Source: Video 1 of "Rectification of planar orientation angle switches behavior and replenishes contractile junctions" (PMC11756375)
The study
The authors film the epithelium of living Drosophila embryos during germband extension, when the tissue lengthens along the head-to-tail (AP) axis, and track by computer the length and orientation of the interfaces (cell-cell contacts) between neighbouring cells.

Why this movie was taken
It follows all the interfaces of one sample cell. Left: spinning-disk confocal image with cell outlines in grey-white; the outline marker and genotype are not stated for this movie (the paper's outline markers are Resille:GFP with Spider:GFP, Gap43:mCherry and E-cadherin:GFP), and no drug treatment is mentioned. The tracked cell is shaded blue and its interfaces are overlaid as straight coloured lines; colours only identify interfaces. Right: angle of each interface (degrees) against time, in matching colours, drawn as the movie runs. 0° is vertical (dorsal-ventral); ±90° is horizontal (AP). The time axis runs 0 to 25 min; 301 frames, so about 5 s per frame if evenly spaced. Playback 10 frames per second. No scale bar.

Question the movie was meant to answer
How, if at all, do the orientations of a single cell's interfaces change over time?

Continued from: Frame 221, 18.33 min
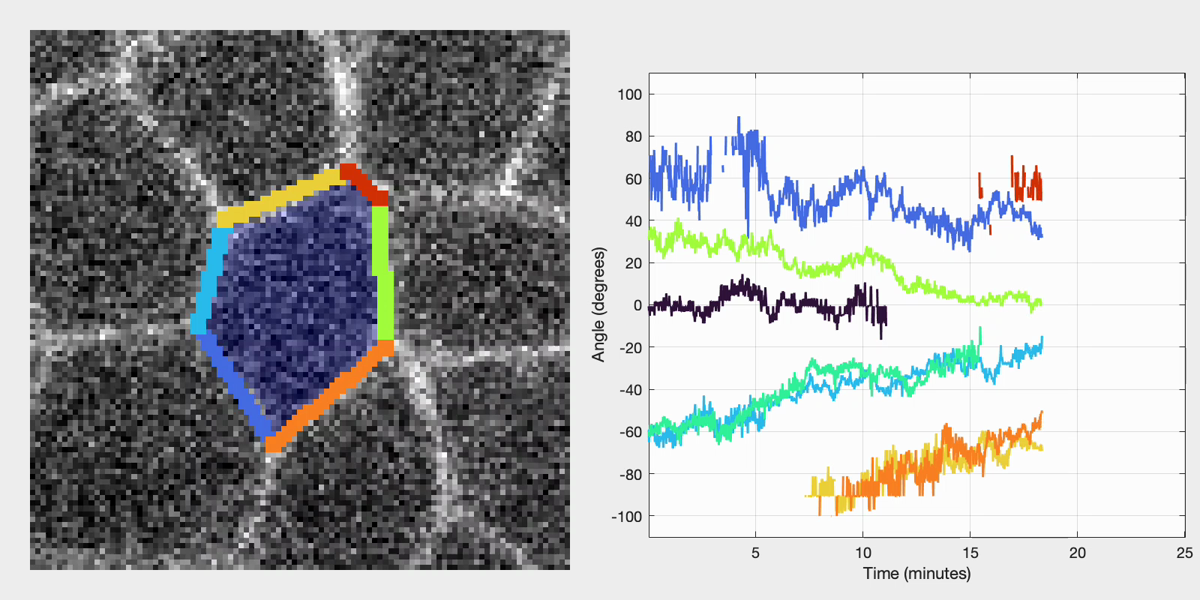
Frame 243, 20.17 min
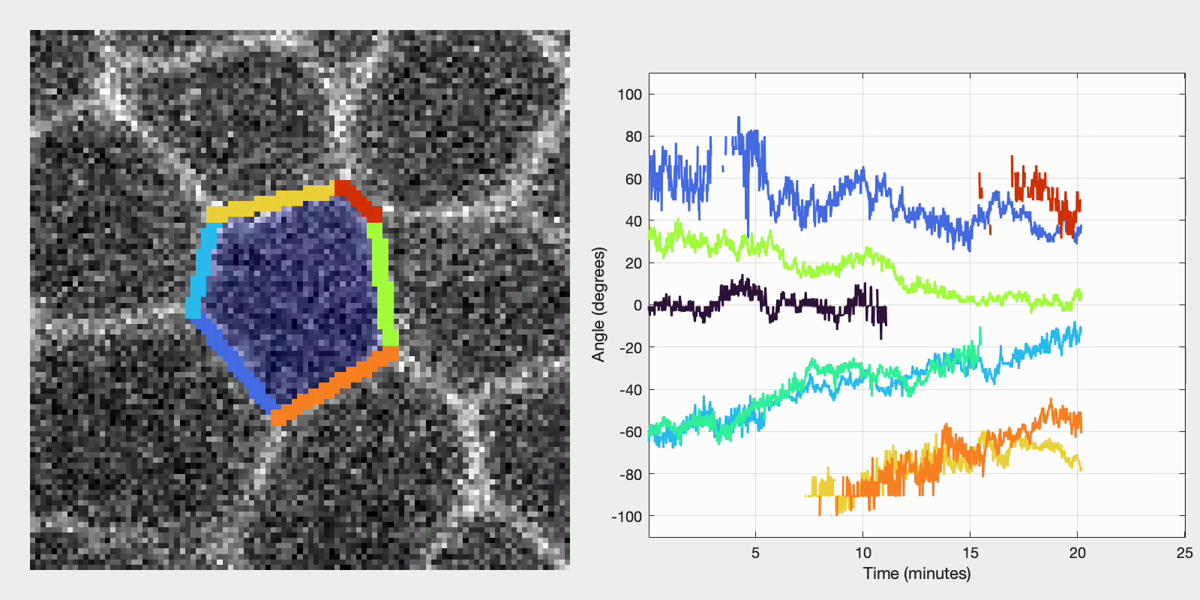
The tissue around the cell confirms its last neighbour loss. The right and lower neighbours, which appeared only to meet across a tiny gap at 16 min, now share a clear contact running outward from the cell's lower right corner. It lengthens roughly threefold, mostly before about 19.6 min, at about 55–60° from vertical. Outgrowth nearer AP separates the tracked cell from its former neighbour, resolving that exchange.

The cell keeps its six neighbours but loses somewhat under a tenth of its DV height and of its apical area, with AP width about constant. The still lower height at 20.17 min itself lies within the frame-to-frame scatter of the outline and is not a separate event.

The upper contact turns from about -68° to -75°, toward AP, and the lower one, after steepening to about -45°, returns to near -54°. The newest contact instead turns toward vertical, from about 55° to the mid-40s though scattered, while the upper left contact drifts only slightly and the right one barely turns. Such unequal turning still argues for deformation coupled to rearrangement over whole-cell rotation.

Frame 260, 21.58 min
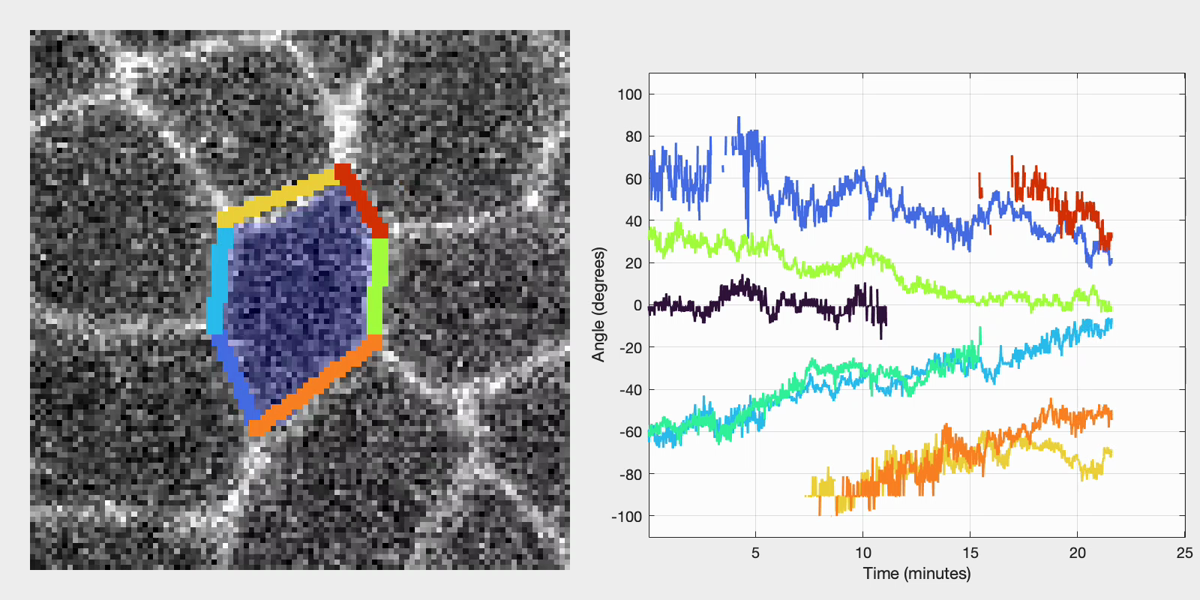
The cell narrows by about a tenth along AP, gradually from the start of the interval, while its DV height rises only slightly and its apical area falls a little. It keeps its six neighbours.

Five contacts turn toward vertical, in opposite senses: the lower left from the mid-30s to the mid-20s, the newest from the mid-40s to near 30°, the upper from -75° to -70°, and the lower and upper left by only a few degrees. The right contact reaches 0°. This is the pattern of relative DV elongation, not rotation.

The right contact loses about a fifth of its length while the newest contact, joined to its upper end, lengthens by about a third. The lower left contact also shortens by about a fifth. Vertices are thus redistributing length, possibly under uneven tension, and the right contact is both vertical and shrinking, as expected of a contact heading for exchange. Two originally AP-leaning contacts on the left now lie near the myosin-rich orientation, though myosin is unseen and neither is collapsing.

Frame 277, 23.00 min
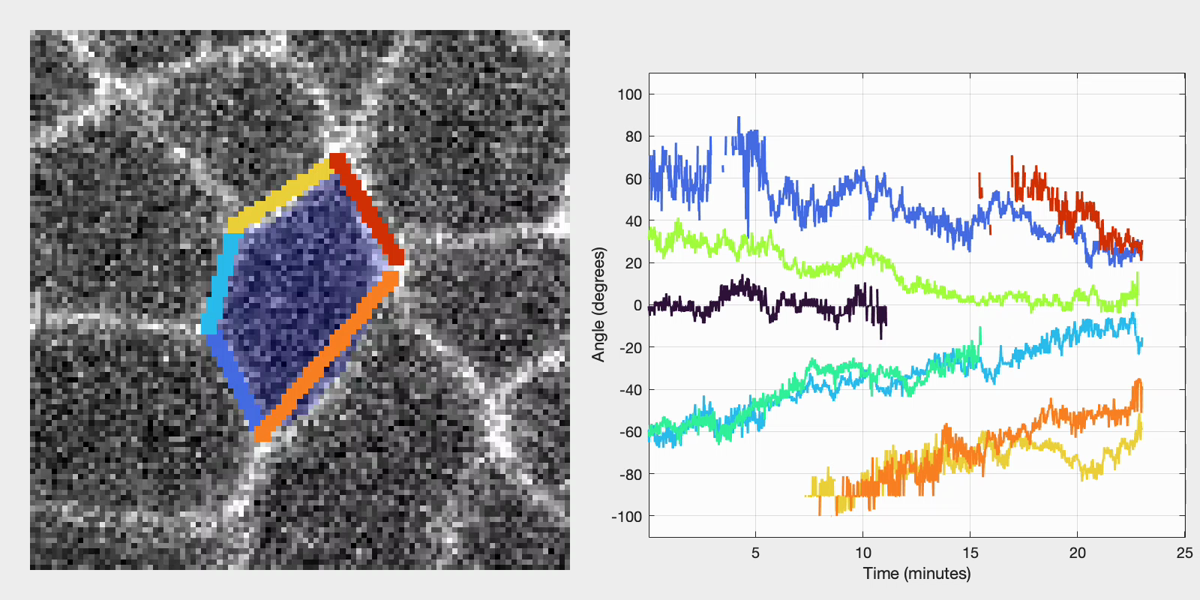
The cell's right contact collapses to a point, bringing it to the verge of losing another neighbour. This contact began about 30° from vertical, reached near 0° by about 15 min, and disappears only now. Its turning therefore preceded its final collapse and may have carried it into the myosin-rich orientation, though myosin is unseen.

The contact shortens modestly until about 22.3 min, then collapses within roughly 40 s. Its lower vertex travels farther than its upper one, and the lower and newest contacts lengthen by roughly 40% and 60%. This fits unequal vertex sliding that transfers length between contacts. The right neighbour now tapers to the corner, but no new contact separates it from the cell, so the exchange is unresolved.

The lower contact turns from about -53° to -40° and bows outward. The upper one turns from -70° to nearly -57°, while the upper left slips back from -7° to about -16°. Area changes little, again favouring deformation with rearrangement over rotation.

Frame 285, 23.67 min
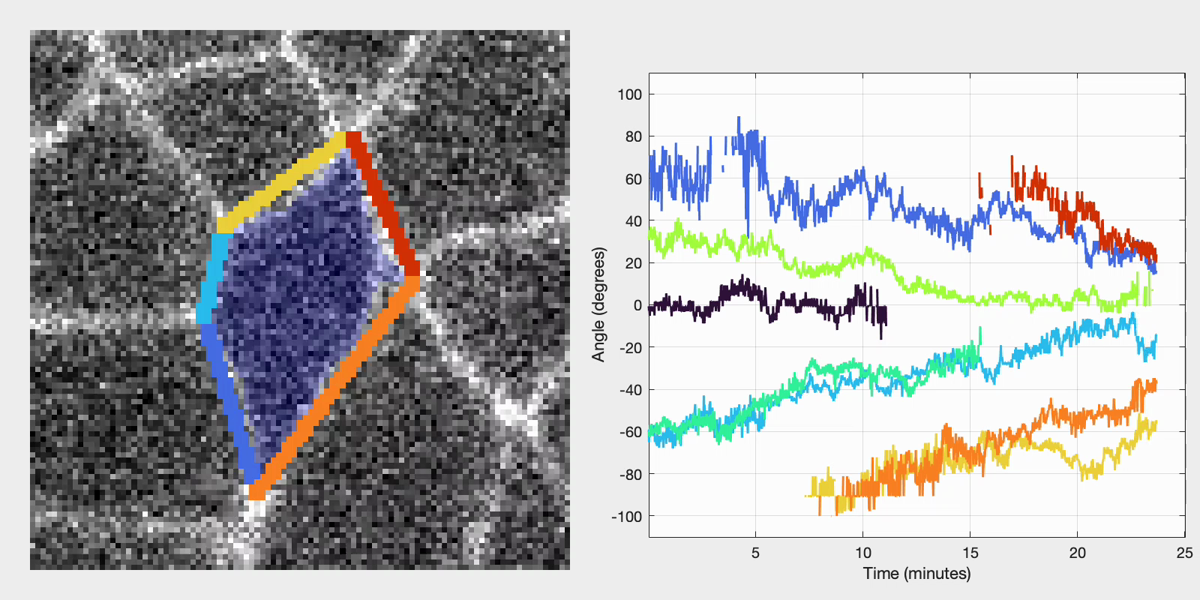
The cell expands its apical face, mainly along DV. Averaged over the surrounding frames, height rises by a little under a fifth, AP width by less than a tenth and area by about a fifth. At this moment the outline looks larger still, but its lower corner jumps back and forth along the bright contact below it from frame to frame. The general sharpness of the membranes does not change, so a shift in imaging level is unlikely. Relaxation after a medial actomyosin contraction could enlarge the cell on this timescale, though myosin is unseen.

The lower corner moves farthest, so the lower left contact lengthens by about a third and turns from about 24° to 16°. The newest contact turns from about 28° to 25° and the lower one slightly, to -36°, both also toward vertical, while the upper one barely turns. These opposite senses again fit stretching, not rotation.

The right contact flickers back twice, at about 23.2 and 23.3 min, then drops out, and no separating contact has formed, so its loss is still unsettled.

Below the cell, the contact between its two lower neighbours looks shorter, bringing another cell closer, but they have not met, and its upper end is the same uncertain corner.

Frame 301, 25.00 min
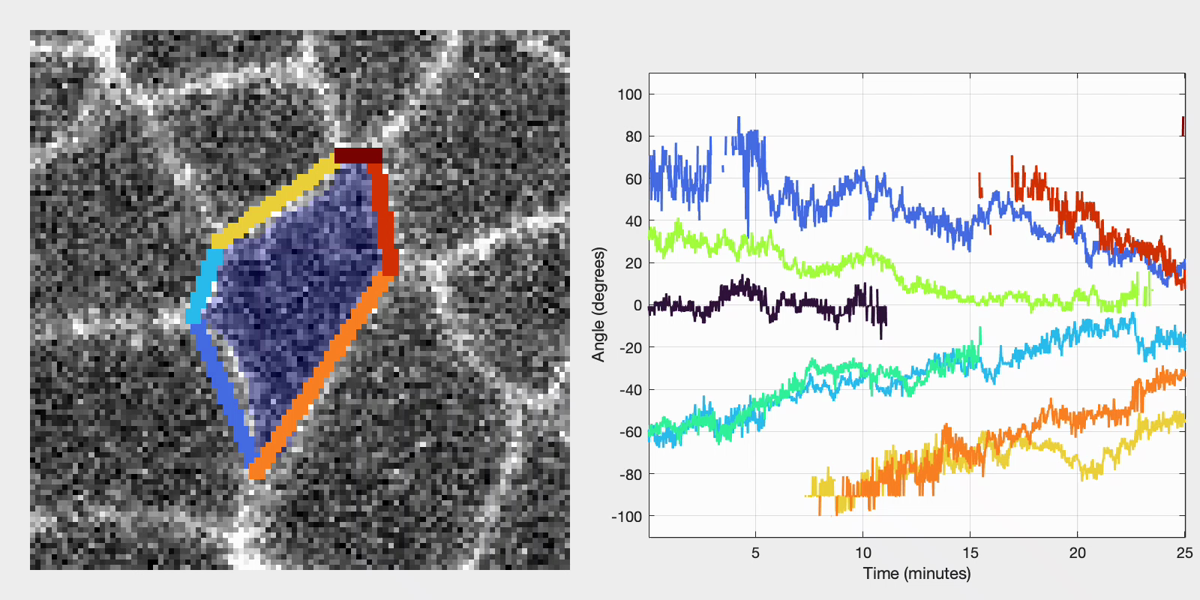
The cell completes the loss of its right neighbour and begins to gain one above. The right contact does not return after 23.67 min, and from about 24.3–24.6 min a short contact, close to AP, separates the tapered right neighbour from the cell, settling the earlier doubt about its collapse. The upper corner opens and closes from about 24.3 min, and a new contact near 90° is tracked there only in the last two frames, so this gain is tentative.

The newest right-hand contact shortens modestly and turns from about 25° to 11°. The cell loses a little height and area, and the contact below it lengthens somewhat, so no exchange follows there.

Over the whole movie, surviving contacts turned toward vertical from both sides: about 60° to 20°, -60° to -17°, and new ones from near -90° to -33° and -54°. This convergence is not rotation. Nor is it passive stretching: in a wider view of the same embryo the tissue around this cell extends along AP and narrows along DV at several percent per minute, which alone would have turned tilted contacts toward AP. It probably reflects vertices sliding, delivering AP-leaning contacts into the orientation known to be myosin-rich, where three contacts collapsed; myosin itself is unseen.

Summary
During germband extension, cells intercalate by shortening steep contacts and growing new ones nearer the AP axis; other work attributes this largely to junctional and medial myosin, unseen here. The tracked cell began with about five contacts, one very short and intermittently tracked. Its sloping contacts turned steadily toward vertical up to about 8 min; it also became taller, but much of that gain came with a lasting jump in image sharpness near 5.5 min. It gained AP-aligned contacts with cells above (about 7.4 min) and below (about 9 min). Its original vertical contact then collapsed (about 11.1 min). The lower right contact, which had turned from -60° to about -20°, vanished at about 15.5 min. Another contact appeared at the upper right corner from about 17 min. The right contact, once at 30°, collapsed near vertical around 23 min, and a separating contact confirmed the loss by 24.6 min. A tentative new contact near 90° was tracked only in the last two frames. The cell finished with six contacts, counting that one.

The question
The movie answers clearly for this cell: most interfaces turn substantially, converging toward vertical from both sides. The 8.08, 12.17, 21.58 and 25.00 min frames show it. The lower left contact goes from about 60° to 20° and the upper left from -60° to -17°; contacts born near -90° reach about -33° and -54°. The original vertical contact stays near 0° until it collapses. Opposite senses of turning rule out whole-cell rotation as the main explanation, and the surrounding tissue rotates by less than 1° per minute. Turning is gradual with temporary reversals, and short contacts give noisy angles. A companion wide view of the same embryo supports some generality: contacts that collapse latest start most tilted, about 30° from vertical, and those still present are within about 10° of it by 15–18 min. The movie does not reveal the cause.

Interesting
1. Contacts turn against the tissue's own strain. Around this cell the tissue extends along AP at roughly 2–5% per minute and, after about 5 min, narrows along DV at a similar rate. Carried passively, contacts tilted by 60° would have ended near 80° or more. The invaginating mesoderm is known to stretch this tissue along DV early on (PMC11081494), but no DV stretch was measured around this cell. Local contraction or vertex sliding may therefore drive the turning. I am confident of the direction, less of the cause. Many cells could be tracked, subtracting local strain from contact turning, in wild type and in embryos with disrupted AP patterning.

2. Two lost contacts turned steeper before collapsing, and the upper left contact is now steep and about half its starting length. Turning might prepare contacts for shrinkage, though the lower right one slipped back toward AP while first shortening and the steep lower left contact persists. This is suggestive only. Whole-embryo imaging found that myosin's orientation stays nearly aligned with DV while patterning genes move with the tissue (PMC9940909), so a turned contact might gain myosin. Myosin and Toll-family receptors could be imaged on tracked contacts, asking whether enrichment follows current angle or original identity.

3. Contacts often shortened unequally from their two ends, with neighbouring contacts gaining length (about 9.3–10 and 22.3–23 min). Independent vertex sliding is reported in this tissue (PMC6037471) and fits. I am moderately sure, since corner positions jitter from frame to frame. Vertex markers such as Sidekick, imaged with myosin, and local myosin inhibition could test this.

